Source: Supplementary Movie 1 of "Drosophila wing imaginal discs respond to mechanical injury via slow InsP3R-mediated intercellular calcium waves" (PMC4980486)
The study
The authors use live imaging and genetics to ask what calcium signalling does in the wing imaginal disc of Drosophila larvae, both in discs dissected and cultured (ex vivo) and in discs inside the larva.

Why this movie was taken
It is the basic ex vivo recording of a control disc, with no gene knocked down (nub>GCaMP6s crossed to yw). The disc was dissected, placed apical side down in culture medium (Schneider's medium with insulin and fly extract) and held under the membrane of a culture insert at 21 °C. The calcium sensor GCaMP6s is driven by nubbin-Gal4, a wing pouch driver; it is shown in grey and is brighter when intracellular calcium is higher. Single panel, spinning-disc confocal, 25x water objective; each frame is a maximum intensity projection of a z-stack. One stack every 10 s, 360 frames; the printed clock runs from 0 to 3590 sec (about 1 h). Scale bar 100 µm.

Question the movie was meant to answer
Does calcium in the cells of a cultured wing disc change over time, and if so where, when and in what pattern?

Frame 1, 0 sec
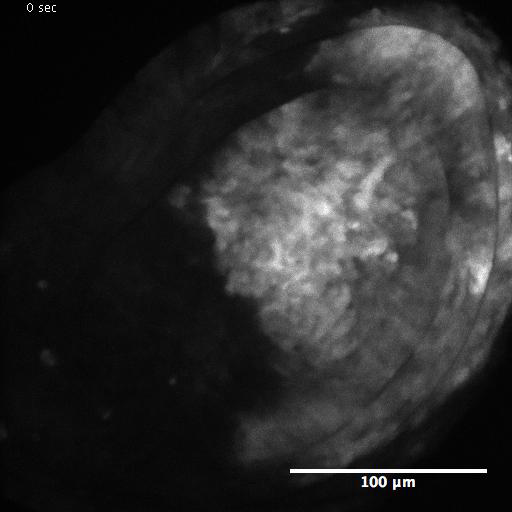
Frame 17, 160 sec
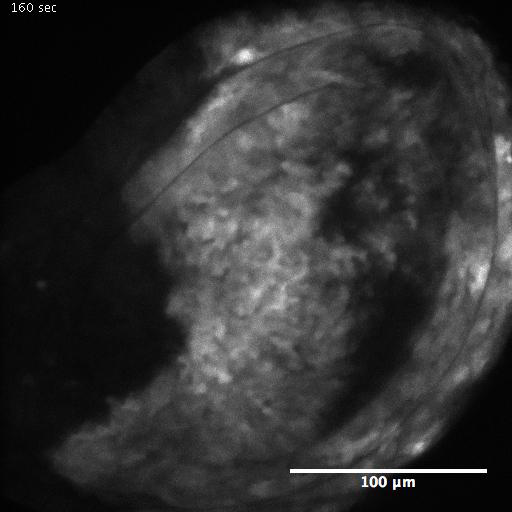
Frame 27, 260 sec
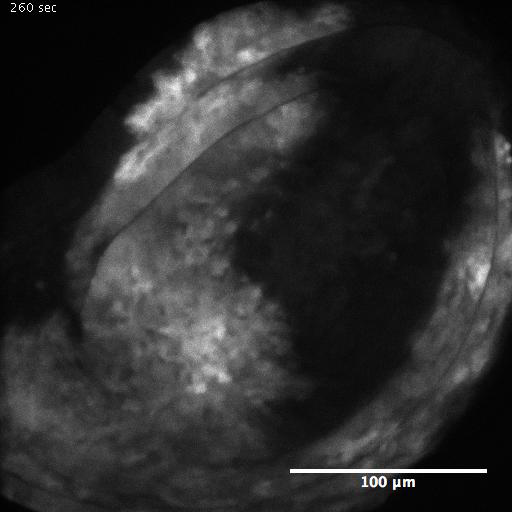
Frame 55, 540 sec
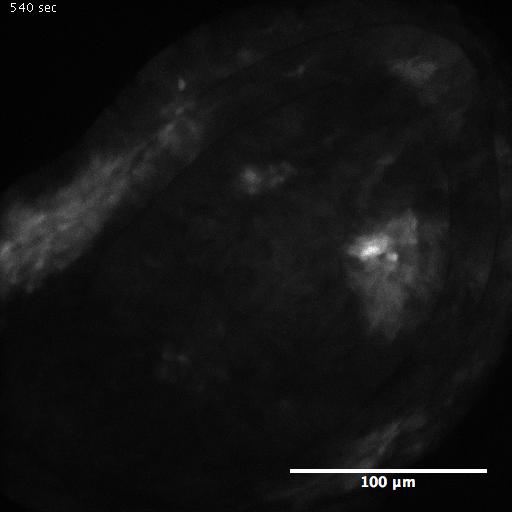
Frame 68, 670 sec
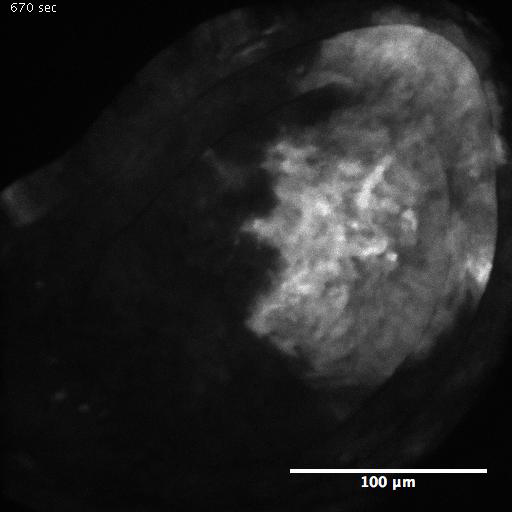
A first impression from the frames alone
The second cycle replays the first almost frame for frame, hinge included, before the pattern drifts. Seen: pairs about 710-720 s apart look alike across the tissue: 0 and 710 sec, 100 and 820, 300 and 1020, 410 and 1120, 510 and 1230, 540 and 1260. Matches include the active island on the far side, the left outer fold, the upper hinge patch and the recovery edge with its notch. Inference: the folded sheet may settle on a repeating trajectory set by fixed local excitability and coupling, rather than by random triggers. Later cycles match in the central pouch but less in the hinge.

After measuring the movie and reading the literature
Calcium waves retrace their route each cycle
In one cultured fly wing disc, each calcium wave retraces the previous one's route about every 11-12 minutes; the central pouch keeps doing so through four successive cycle pairs while the surrounding hinge gradually slips out of step, and the source paper already states the repeat and plots the fading whole-image rhythm.

What cannot be tested comes first: there is only one control ex vivo whole-disc movie, no block-and-washout experiment and no z-stack. The claim below is about one disc, and its cause is inferred.

A calcium wave sweeps this cultured wing disc, leaves it dark, and returns along nearly the same route. With each block scaled to its own range, all of the first 70 frames find their best partner 62-80 frames later, 64 of them with correlation above 0.5. There are no repeated frames and almost no drift; jittering tissue timing destroys the match.

The first reader overstated two things. Two of six named pairs, at 510 and 540 s, match poorly. And replay does not end after cycle 2. In the pouch, 68, 63, 62 and 67 of 70 frames find a good partner in successive blocks; in the hinge 63, 41, 4 and 0 do. A smooth sweep accounts for most delay variance, but the remaining fine structure also recurs in 16 of 16 tests against spatially correlated surrogates. Agreement is absent for the truncated cycle 5 to 6, and pouch peaks dim from 78 to 51.

Hinge sectors differ in period: two of twelve are faster than the pouch, eight slower. Their rank order persists between non-overlapping halves, but only modestly (rho 0.60, p=0.049, neighbouring sectors not independent). Unequal regional rhythms would make the hinge slip. Waves failing to arrive, culture run-down and layer mixing may each contribute. Three of six upper-right activations began detached from other active tissue and three did not, so a hinge pacemaker is unproven.

Other movies add little: 0 of 5 show a clear replay, and the three knockdowns lack large waves to replay.

The best-supported explanation is persistent tissue heterogeneity guiding a coupled, refractory wave. An attractor is not shown.

This is in the source paper. It says the pattern is "generally repeated" per disc, citing this movie; Fig. 1b prints replay pairs 720 s apart; and Supplementary Fig. 1J shows six diminishing peaks at the times I measure over this movie's whole frame. Balaji et al. (PMC5317010) independently report replicated paths and fewer hinge waves, and state that the hinge does not initiate waves. What is left is a count of how the hinge slips, cycle by cycle, with two hinge sectors faster than the pouch, in one disc.

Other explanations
1. Expression differences, drift, duplicated frames: excluded; under 0.02.
2. Random triggers that repeat by luck: 4 of 4 pouch pairs exceed the jitter null (0.67-0.75 vs maximum 0.27); about 0.03.
3. Any smooth sweep from a fixed start side: it explains 76-94% of pouch delay variance, so most of the raw similarity; but residuals recur above spatially correlated surrogates in 16 of 16 tests. As the whole explanation 0.05.
4. Hinge drift is only pouch waves failing to reach far hinge (as PMC5317010 argues): fits 8 of 12 sectors that are slower than the pouch, but not the 2 of 12 that are faster. As sole cause 0.3.
5. Peripodial and folded layers mixed by the projection: not testable without z; contributor 0.3.
6. Run-down in culture: pouch peaks fall 78 to 51 and hinge peaks 49-51 to 32; likely contributor 0.5, sole cause of hinge drift 0.15, since run-down alone does not explain faster sectors.

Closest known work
Nearest, opened: PMC4980486 (source) states the within-disc repeat for this very movie and plots its fading rhythm; it does not separate the hinge.
Nearest independent paper, passages opened: PMC5317010 (Balaji 2017): 'spatial propagation paths replicated in a remarkably similar pattern with each oscillation'; nearby origins within a disc; hinge 3.3 vs pouch 5.1 waves/h; 'the hinge did not initiate waves itself'; suggests IP3 receptor refractoriness, cell heterogeneity and gap junctions. Same: the finding and most of the explanation. Left as new: the measured hinge slip by cycle, and 2 of 12 hinge sectors cycling faster than the pouch, in one disc.
PMC8601605, passages opened: initiator/standby cell model; passages read do not treat replay or hinge.
PMC9450890, abstract only: independently paced calcium rhythms in fly gut cell types; analogy.

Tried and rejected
Isolated births anywhere in the disc (13 growing events: 6 hinge, 7 pouch): sensitive to threshold, frame edge and projection. Event counts per pixel: inflated by flicker in the upper-right hinge. Half-movie period maps by pixel: halves overlapped, r=0.30; replaced by non-overlapping halves by sector. Clone movie and in vivo Movie 3 recurrence: small waves or rough rotation registration; not evidence of absence. Knockdown masks were simple intensity masks, and slow trends dominate InsP3R and SERCA. Two parts of a check failed on an index error and were rerun as a check. My earlier remark that the supplement page showed only legends applied to page 2; the graphs are on page 1 and are now included.

